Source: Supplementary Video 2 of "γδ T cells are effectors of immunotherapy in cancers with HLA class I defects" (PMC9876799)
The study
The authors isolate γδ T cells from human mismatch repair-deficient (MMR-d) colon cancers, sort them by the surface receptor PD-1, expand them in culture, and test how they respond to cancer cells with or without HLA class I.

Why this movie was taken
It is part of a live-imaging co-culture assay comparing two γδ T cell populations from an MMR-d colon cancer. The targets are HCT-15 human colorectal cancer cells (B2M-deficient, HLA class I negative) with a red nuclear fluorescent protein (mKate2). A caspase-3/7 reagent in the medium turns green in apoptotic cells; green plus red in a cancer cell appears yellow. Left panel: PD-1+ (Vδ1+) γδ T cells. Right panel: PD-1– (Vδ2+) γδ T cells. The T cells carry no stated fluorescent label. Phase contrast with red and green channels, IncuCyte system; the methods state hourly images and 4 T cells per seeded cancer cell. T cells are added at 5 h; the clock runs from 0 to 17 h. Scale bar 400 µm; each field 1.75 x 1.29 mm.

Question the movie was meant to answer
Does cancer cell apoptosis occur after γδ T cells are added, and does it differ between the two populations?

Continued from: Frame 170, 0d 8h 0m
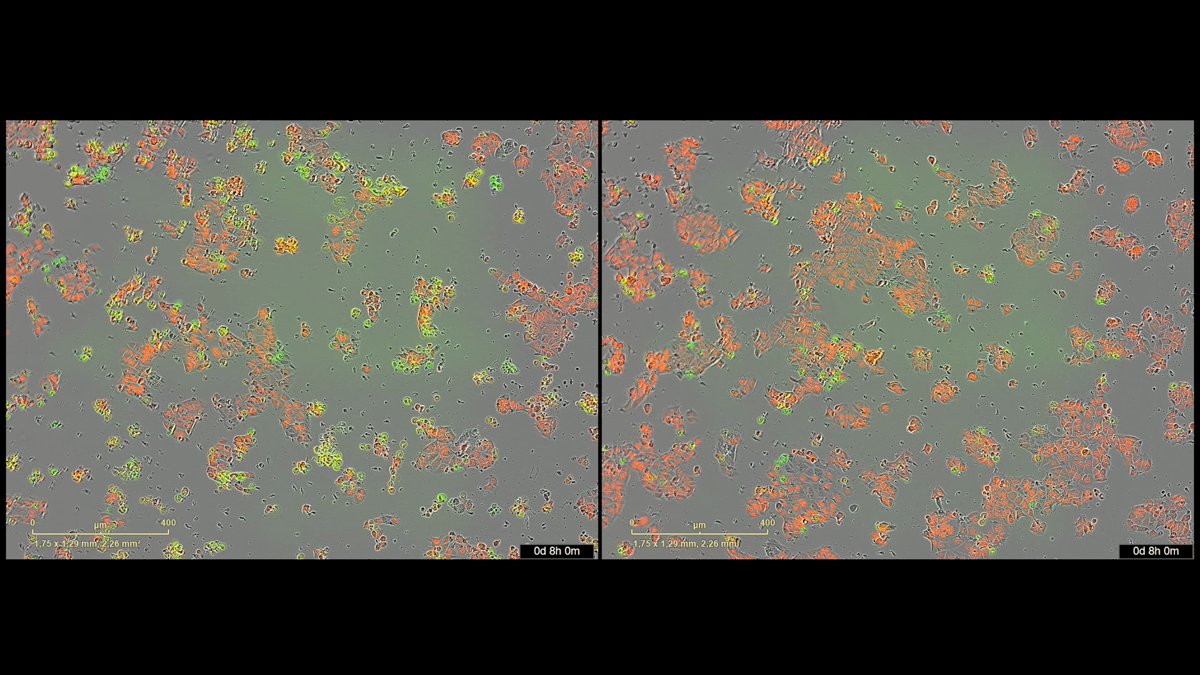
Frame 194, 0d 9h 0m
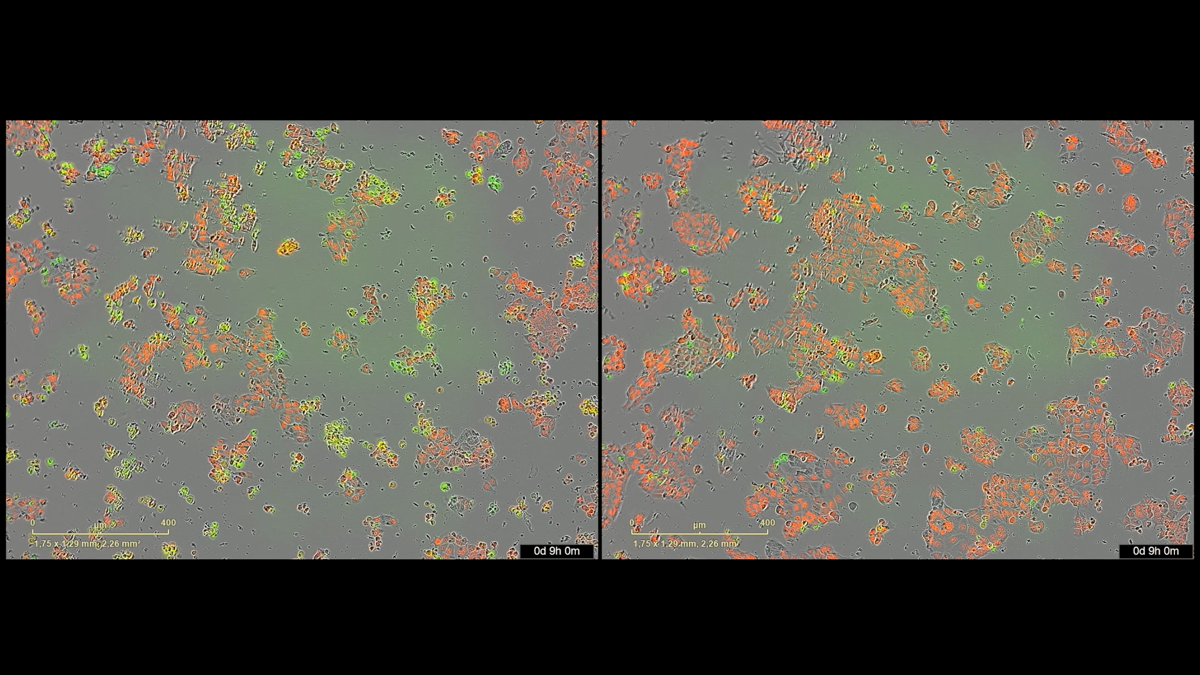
HCT-15 cells in the PD-1+ well are still losing their spread shape, often before caspase-3/7 signal appears. The curved island has drawn further into a clump, apparently leaving a few caspase-positive cells separated where its lower tail had been. Nearby, a flat, angular island has pulled in its corners and compacted while keeping mKate2 and showing almost no caspase signal. Contact with T cells probably weakened its adhesion and let actomyosin tension shorten it, but early sublethal injury or ordinary contraction is possible. The dying heap has moved again, consistent with lost anchorage. Total caspase signal has not clearly risen, perhaps because the easily reached cells were hit first.

In the PD-1– well, the large central island looks looser, with rounded cells along its lower lobe, and a group near the outer edge has gained a few caspase-positive cells. Most large islands remain cohesive and negative, so killing there is still slower or less extensive.

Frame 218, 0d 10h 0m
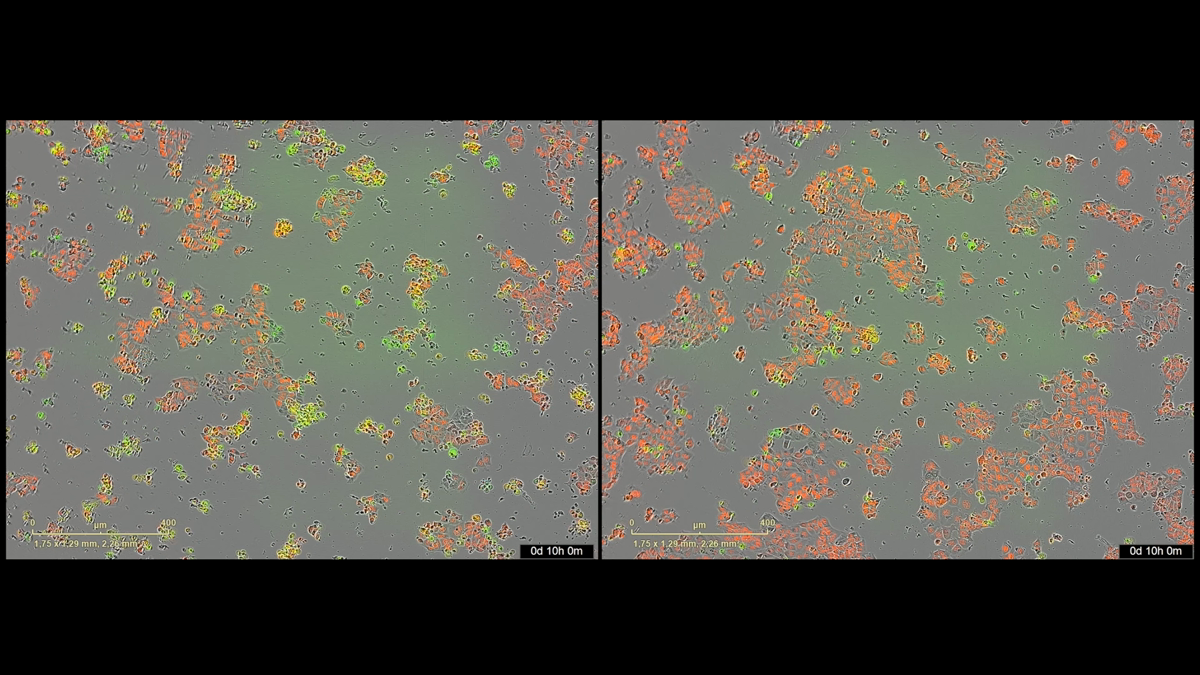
HCT-15 cells in the PD-1– well are still entering apoptosis in small groups, although new activation now only balances the signal that fades. A compact mKate2-positive clump beside the central island, bunched up since about 7 h and hardly caspase-positive an hour ago, now shows strong overlap of the two signals. Rounding therefore preceded clear caspase-3/7 activation by hours in this group. A small arch-shaped cluster keeps the single clearly positive cell it already had and shows no spread to its neighbours. The clump exposes much of its edge to T cells, which probably helps explain why it succumbs while the broad lower islands stay joined and mostly negative. The island with the open rim has also drawn in, its flat base now smaller and more crowded, consistent with contraction after weakened adhesion.

In the PD-1+ well, an upper island's detached arm has become a compact, strongly positive clump. The dying heap has slid about 90 µm against the neighbouring island while staying caspase-positive, so it is probably loose and drifting. Total signal there has not clearly risen either, but apoptosis remains about three times more widespread. Both whole fields also shifted together, so only movement relative to neighbours can be read as biological.

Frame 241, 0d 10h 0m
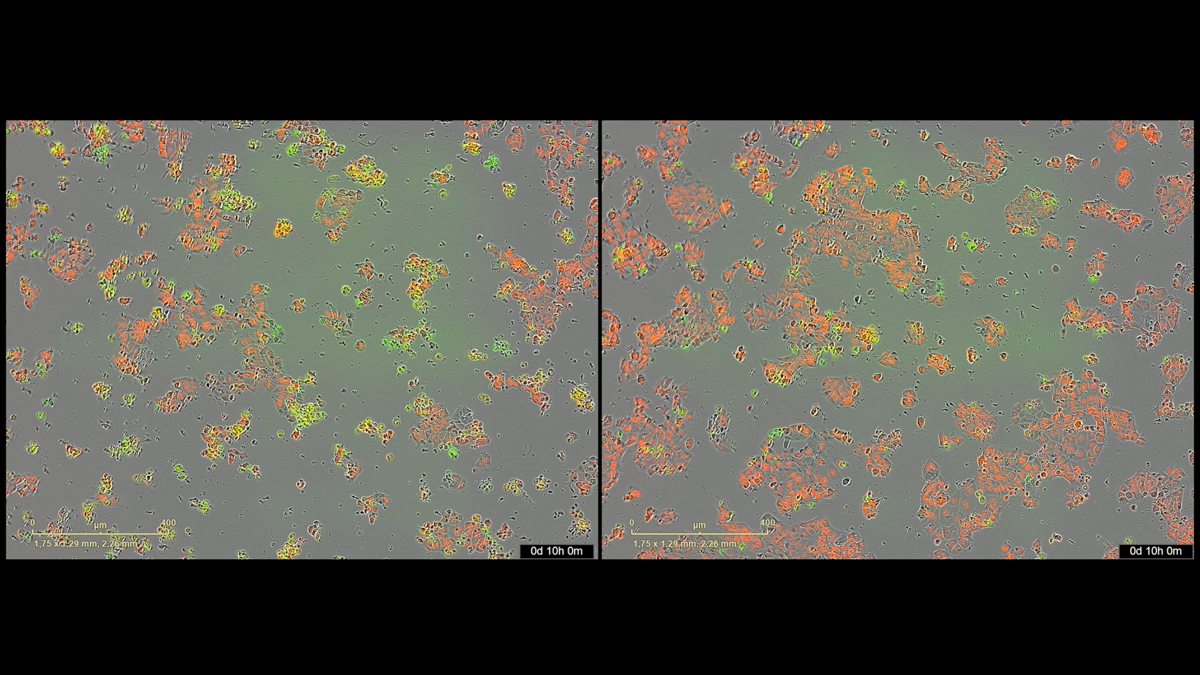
The co-cultures show no new behaviour here: the clock stays at 10 h, and every cancer island, T cell and caspase-3/7-positive cell keeps its place and signal, so this is the same hourly image held on screen. It says nothing about whether killing has slowed.

The held time point does support the idea that T cell access shapes where HCT-15 cells die. In the PD-1+ well, a branched island still has a mostly flat, caspase-negative, mKate2-positive centre, while rounded positive cells lie mainly along its margins and tips. Small isolated clumps nearby are positive almost throughout. One of these clumps has caspase signal with very little mKate2, so it could be low-reporter or late-dying cancer cells, or dying T cells. About five hours after T cell addition, apoptosis remains more widespread in the PD-1+ well.

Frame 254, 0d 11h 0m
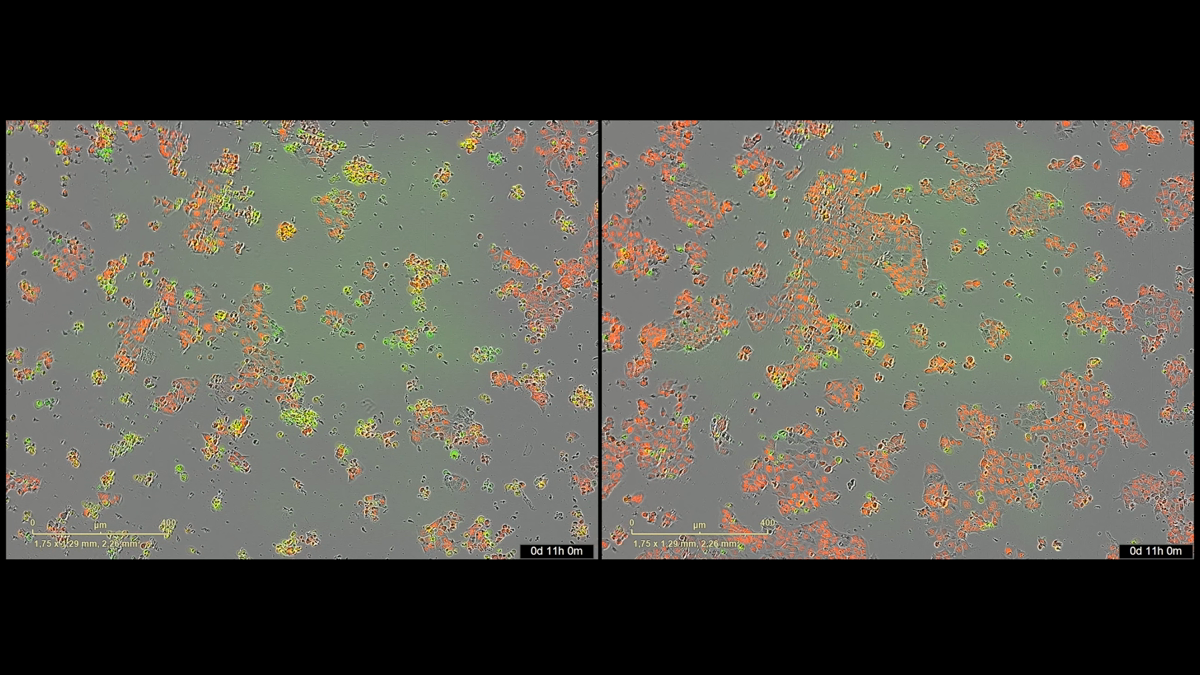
HCT-15 cells in the PD-1– well continue to loosen from small groups and island margins, and shape again changes more than caspase-3/7 signal. A small arch-shaped group has come apart into a knot of rounded cells and a separate remnant, and its one bright caspase signal has dimmed. On a broad lower island that has its own internal gap, cells strung along one shoulder have balled into a tight cluster, still mKate2-positive and mostly caspase-negative. T cell attack probably weakened their adhesion so that cortical tension rounded them up, though contraction without lethal injury remains possible. The branched island nearby keeps its positive cells at its tips, while broad sheets stay joined.

In the PD-1+ well, apoptosis is still more widespread, but several small positive clumps look dimmer and the total signal has stopped rising. Dead cells may be leaking dye, degrading DNA or lifting out of focus, so recovery need not be inferred. Counting positive cells at late times could therefore miss cells that have already died.

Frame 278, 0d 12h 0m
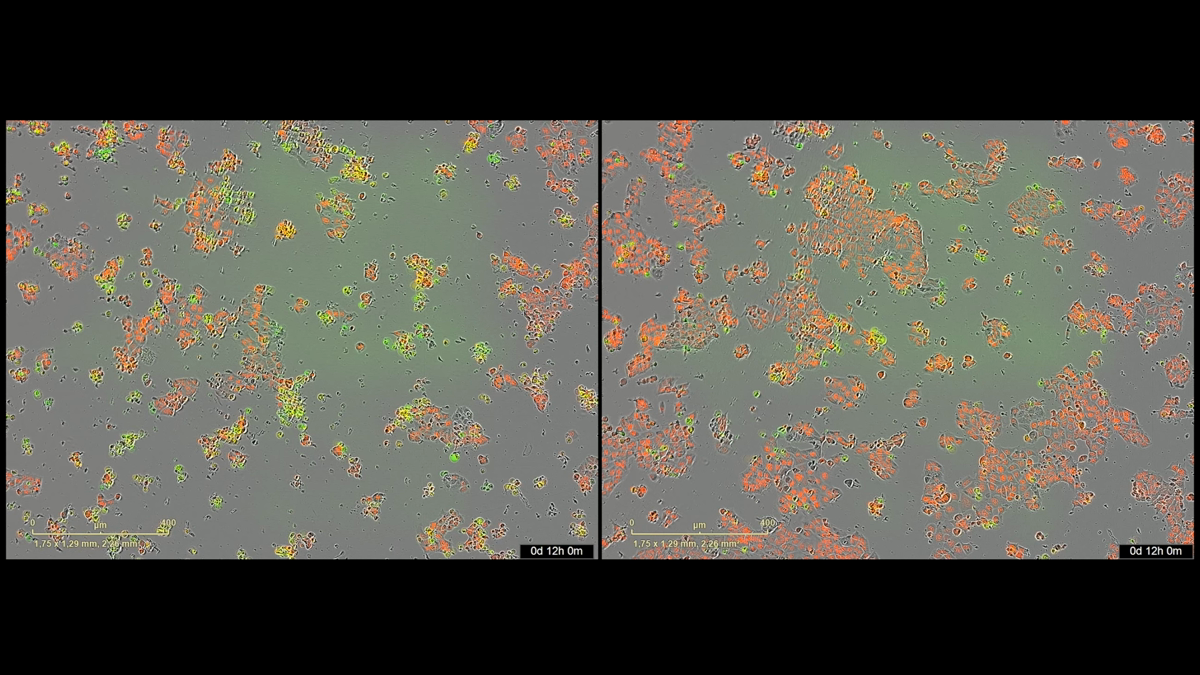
Dead and dying HCT-15 cells in the PD-1+ well are separating mechanically from living neighbours. The dying heap has changed from a compact mound into a column hanging from an island's lower end, with a few rounded cells loose below it. Farther along, a caspase-3/7-positive clump that stood apart now appears to lie against the next island. Moving that far in an hour suggests passive drift of unanchored cells rather than epithelial crawling. In a small isolated group, positive cells have bunched at one side while an mKate2-positive, caspase-negative neighbour lies stretched beside them, so cells sharing the same surroundings differ in fate. Unequal T cell contact or different sensitivity to granzymes could explain this.

The island above the heap still has spread, elongated, negative cells seven hours after T cell addition, so killing remains incomplete. In the PD-1– well, broad islands keep their mKate2 and stay joined, with positive cells still limited mainly to small groups and margins. Little new apoptosis is evident there, so its lag is not turning into catch-up.

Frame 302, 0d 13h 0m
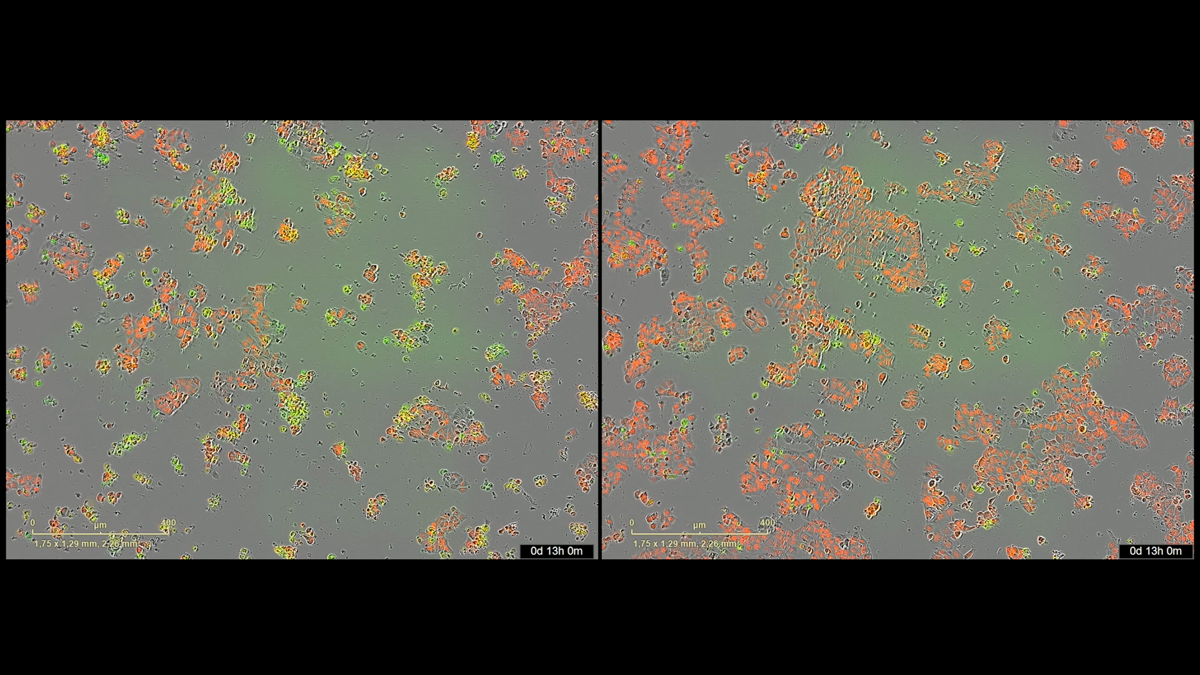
Eight hours after T cell addition, HCT-15 cells in the PD-1– well are still moving and spreading as viable epithelium. Below a large, mostly negative island, a bar of narrow cells and its neighbour have rearranged, and one mKate2-positive cell is now broadly flattened with angular edges. Such spreading needs working adhesions and actin, so T cell exposure has not disabled these cells. An adjacent island keeps a flat, cohesive sheet around a few positive cells that look fewer or dimmer, probably through extrusion, signal loss or defocus rather than reversal of apoptosis.

In the PD-1+ well, cells around a triangular island instead draw inward. Its side arm has tightened into rounded, mostly caspase-negative cells joined by thin, stretched ones, suggesting contraction against weakening attachments. Below it, positive cells have bunched tighter beside negative neighbours, and a positive clump has moved against the island above, by drift or traction. Apoptosis remains more widespread here, with no sharp new wave, perhaps because susceptible, accessible targets are running out or the T cells are tiring.

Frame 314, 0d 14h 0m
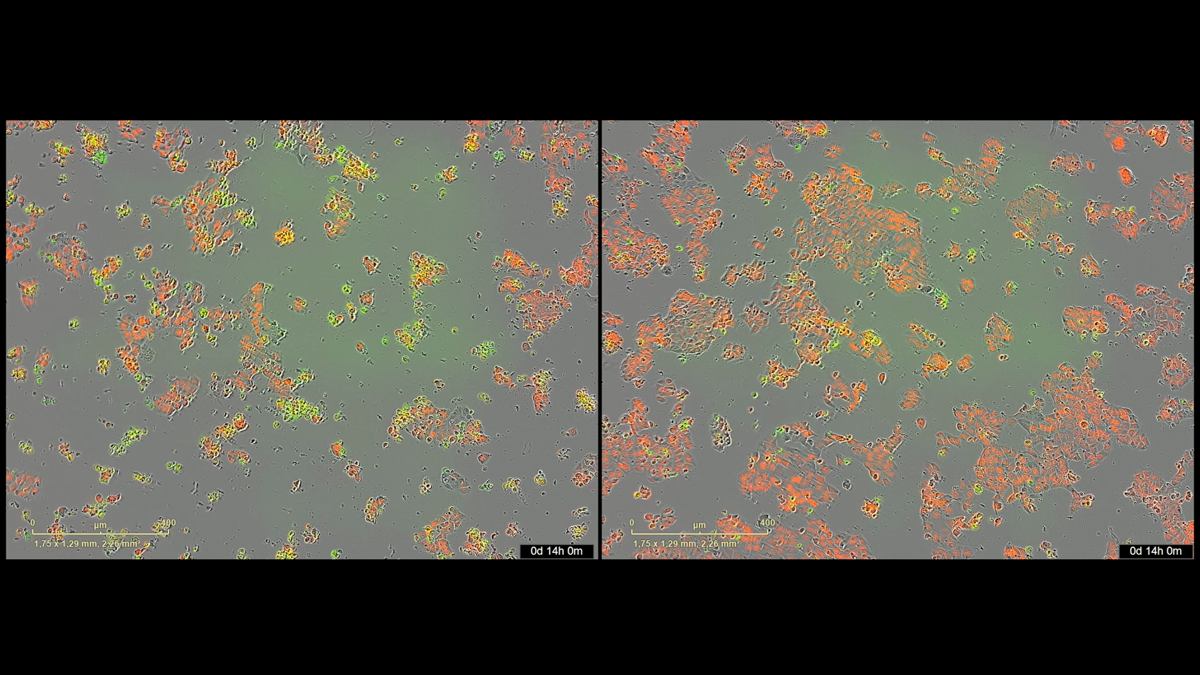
HCT-15 cells in the PD-1– well are repairing an island after about nine hours with T cells. The island whose rim split at 8 h has closed its cleft: the two bunched arms, already closer at 13 h, have spread and rejoined above their flat base as cohesive, mostly caspase-3/7-negative cells. Its rounding was therefore at least partly reversible. Protrusive crawling and renewed cell-cell adhesion probably drove the closure, as in wound closure in other epithelia; cell division could contribute. In other work, tumour cells survive and repair single perforin hits from cytotoxic T cells and die when several arrive close together (PMC8410835), so sublethal attack is one possible cause of the earlier rounding. Nearby, a compact group now has angular, spread edges, and the bar of bunched cells has stretched flat.

Repair is not universal. A neighbouring flat island has opened gaps and rounded along one side, while a small group has tightened, with caspase signal overlapping mKate2.

In the PD-1+ well, the dying column has swung sideways beneath its island, consistent with weak anchorage. Apoptosis stays more widespread, though some clumps look dimmer, so fading signal need not mean survival.

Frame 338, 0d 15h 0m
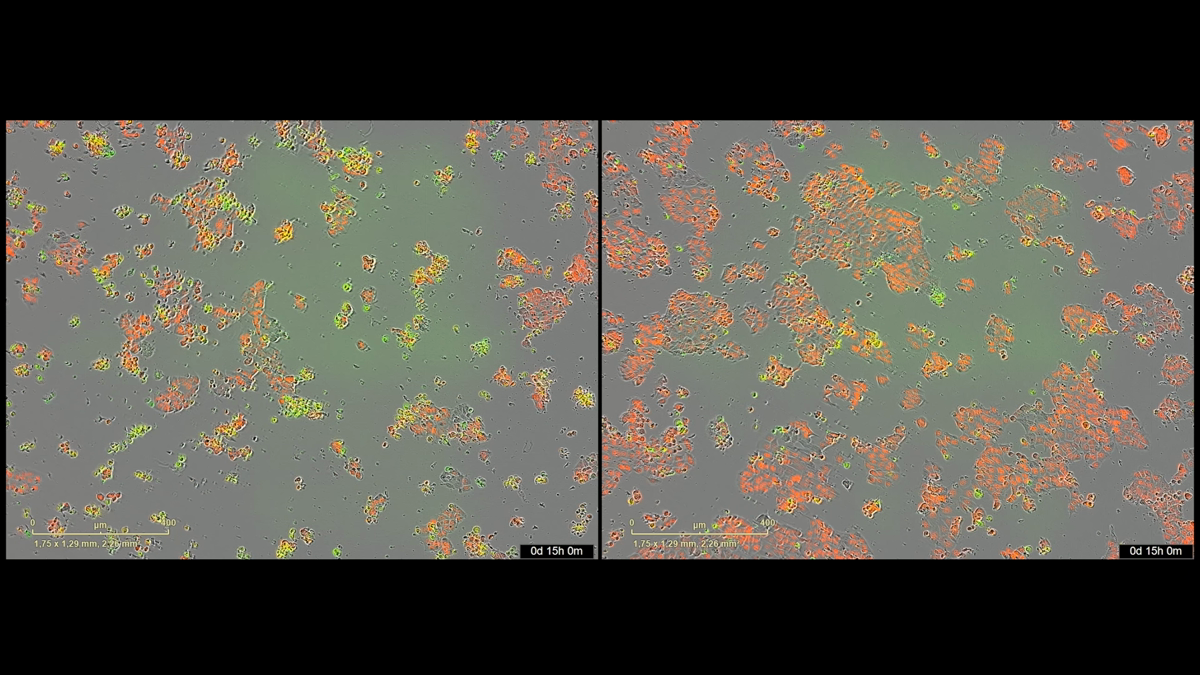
HCT-15 cells in the PD-1+ well are diverging: some survivors are spreading while neighbouring groups keep collapsing, ten hours after T cell addition. One island that carried rounded cells now looks flatter, with elongated mKate2-positive nuclei and its few caspase-3/7-positive bodies mostly at the margin. Rounded cells may have respread, or dying cells may have been extruded while neighbours closed beneath them. A fan-shaped group nearby has narrowed and now seems to touch the clump below, probably through contraction and crawling.

Elsewhere cells still round up. The long island above the dying column has tightened into knots of rounded, mKate2-positive cells with little new caspase signal, so contraction there has not yet led to detectable apoptosis. A larger island farther up has also tightened and gained overlap of caspase with mKate2, but it had carried positive cells along its flank for hours, so this looks like continued loss rather than a first attack.

In the PD-1– well, broad sheets stay joined and largely caspase-negative, while one flat island still holds rounded cells and scattered positive spots. Killing there remains local, without catch-up.

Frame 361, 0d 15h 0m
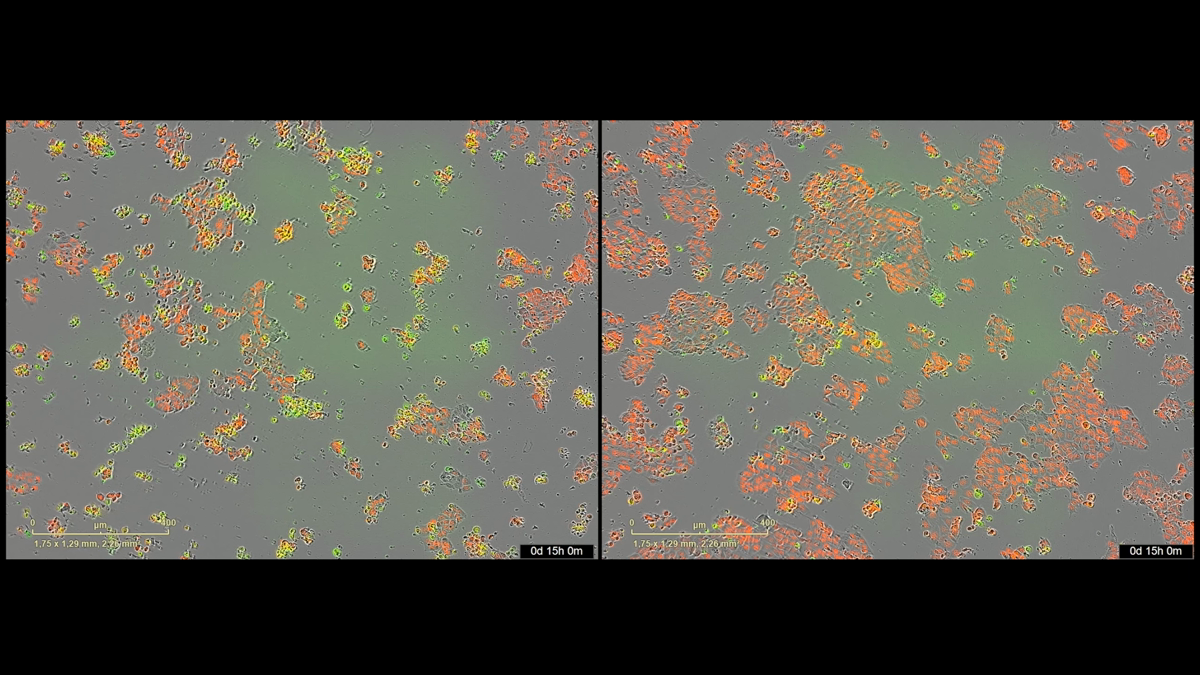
The co-cultures show no new behaviour here: the clock stays at 15 h, and every cancer island, rounded cell and caspase-3/7-positive spot keeps its place, so this is the same hourly image held on screen. It cannot show whether killing is continuing or has stopped.

The held time point does show how well a broad HCT-15 sheet in the PD-1– well has survived ten hours with T cells. Its cells remain flat, polygonal and joined, with mKate2-positive nuclei. Positive cells are few and sit mostly at its margins or in small neighbouring groups. Small rounded cells, some probably T cells, lie along its edges and apparently on top, while the cancer cells around them stay caspase-negative. If they are T cells, proximity alone is not enough to trigger apoptosis, so weak recognition or weak killing probably matters as well as the limited access I stressed earlier.

